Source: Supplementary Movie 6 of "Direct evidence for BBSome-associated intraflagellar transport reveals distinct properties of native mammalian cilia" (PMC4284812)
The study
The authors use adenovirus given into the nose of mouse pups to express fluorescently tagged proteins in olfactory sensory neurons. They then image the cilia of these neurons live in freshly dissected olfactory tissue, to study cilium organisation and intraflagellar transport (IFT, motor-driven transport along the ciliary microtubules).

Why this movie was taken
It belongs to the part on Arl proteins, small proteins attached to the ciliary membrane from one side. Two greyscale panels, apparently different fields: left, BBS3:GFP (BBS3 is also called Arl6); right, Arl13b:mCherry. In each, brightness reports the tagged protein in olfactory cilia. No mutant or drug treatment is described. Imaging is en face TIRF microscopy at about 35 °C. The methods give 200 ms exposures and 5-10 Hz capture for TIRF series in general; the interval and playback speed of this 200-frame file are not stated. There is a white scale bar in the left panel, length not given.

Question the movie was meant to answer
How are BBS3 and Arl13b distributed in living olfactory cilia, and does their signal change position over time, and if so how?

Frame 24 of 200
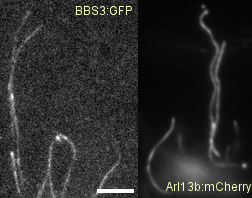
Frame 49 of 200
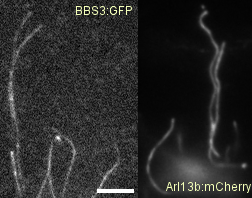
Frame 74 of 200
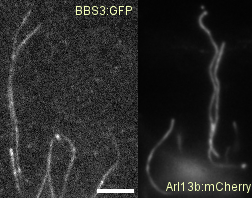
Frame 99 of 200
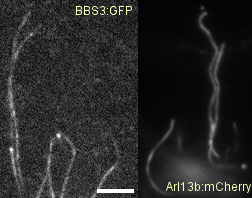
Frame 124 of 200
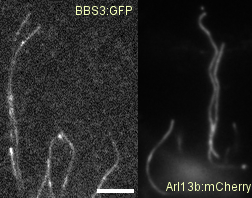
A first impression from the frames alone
BBS3 runs tipward repeatedly, but no discrete return is seen. Seen: a succession of compact BBS3 spots moves to the free ends. One reaches the shorter branch's tip by about frames 160-165 and another reaches the farther branch's tip near 170. No bright spot can be traced back down, although tips dim after arrival. Established: in many cilia, IFT trains remodel at the tip and return, and BBSomes return with them. Inference: BBS3 may come off the train at the tip, for example by GTP hydrolysis and release to the continuous membrane pool, or it may return in trains too small to stand out. A one-way particle cycle with diffusive return would be an unusual GTPase cycle.

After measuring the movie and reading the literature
Mostly tipward BBS3 runs; paper already shows returns
In this movie BBS3 clusters travel visibly toward the tips of smell-neuron cilia and only one of six traced paths gives a return that holds up statistically, but the source paper already shows BBS3 moving both ways.

The first reader saw BBS3 spots run repeatedly to the ends of olfactory cilia with none returning, and proposed a one-way particle cycle with diffusive return. The runs are real. The absence of returns is nearly, but not quite, what this movie shows, and the proposed cycle is not supported.

All 6 BBS3 paths carry tipward tracks beyond a family-wise shuffled null, mostly at 0.4-0.8 px/frame. Two bright spots reach tips near frames 165 and 170, and both tip signals then partly fall. Direction-filtered variance favours the tip 1.6 to 3.1-fold in five paths; the sixth is contaminated.

Returns are scarce. Only 1 of 6 paths, the right-hand cilium, passes in both unmasked and masked forms (p=0.005 and 0.001; following the bending cilium, 0.012 and 0.002). The track spans about frames 115-190. Evidence against it comes first: using frames 1-155 alone it is not significant (p=0.07, 0.09), so it leans on the period when the cilium straightens. I put it at about 75% real. A second, slow track in the long cilium stands out locally but fails family-wise (p=0.10). Midleft and short pass in one version only.

Could more be hidden? Injected baseward spots at full amplitude were always recovered; at half amplitude in most paths; at a quarter, often missed. So returns as bright as the brightest outgoing runs are excluded in the times and places sampled, whereas dim ones are not. The detector recovers IFT122 returns (p=0.01) but not the visible IFT88 ones (p=0.11, 0.22), so its silence is weak evidence. Tipward bias is also not special to BBS3: 4 of 4 BBS2/BBS4 paths in Movie 4 show it, at 1.8-3.7, against 0.8-1.1 for two IFT88 paths. The authors count 1,146 returning against 1,735 outgoing BBS4 particles.

The source paper decides the matter more than this movie does. It says BBS3 moves in both directions, citing this movie, and Fig. 6d shows several baseward BBS3:GFP tracks by eye. Its mean return speed for IFT is slower, 0.14 against 0.22 um/s. Supplementary Fig. 3 covers rare IFT88/Kif17 behaviours, not BBS3.

The nearest opened paper outside it reports that Chlamydomonas BBS3 diffuses without IFT and contrasts this with worm and olfactory cilia. What stays open is whether return trains carry less BBS3 each. One channel, one movie and about 30 frames after the large arrivals cannot test that, and nothing here bears on GTP hydrolysis. I judge this ordinary bidirectional transport already in the source paper.

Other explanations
1. Strict one-way particle cycle with only diffusive return: about 3%. Against: Fig. 6d; likely return in 1 of 6 paths. For: 5 of 6 paths without a reliable return.
2. Partial unloading of BBS3 at the tip, with dimmer return trains: about 35%, compatible with the best explanation. For: tip signal partly falls after both large arrivals (2 of 2), bright membrane pool. Against: similar bias for BBS2/BBS4; decay may be bleaching, bending or spreading. The needed test, BBS3/BBS4 ratio by direction or tip photobleaching, cannot be run here.
3. Delay at the tip beyond the movie's end: about 30% as a contributor; only about 30 frames follow the two large arrivals.
4. Right-cilium return is produced by bending: about 20%. For: significance depends on frames after 155, when it straightens. Against: survives ridge-following.

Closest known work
PMC4284812 (source, opened): same probe and cell; states and plots bidirectional BBS3 transport. 
PMC7963478 (opened): Chlamydomonas BBS3::YFP does not undergo IFT and diffuses, while BBSomes ride IFT; it contrasts this with C. elegans and mammalian olfactory neurons. Different organism, and no tipward BBS3 particles there.
PMC4518664 (abstract only): IFT27 acts on nucleotide-empty ARL6 and promotes BBSome exit; no one-way BBS3 particles in the abstract.
PMC5703605 (abstract only): IFT25 is required for BBSome export in Chlamydomonas.
Left as new: only an unquantified question, whether return trains carry less BBS3 than outgoing ones.

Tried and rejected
First whole-window scan was dominated by static bands. Pointwise thresholds in checks ignore the search over speeds; replaced by a family-wise test (a check returned nothing). That lowered path B's return from claimed to unproven. Masked p-values are lenient: masked scans also 'pass' in midleft and in BBS2/BBS4 paths, some near the tip edge or with tiny signal, so a masked pass alone is not counted. Midtip variance ratio discarded because a spot drifts sideways. No um/s conversion: bar length and interval are not given.

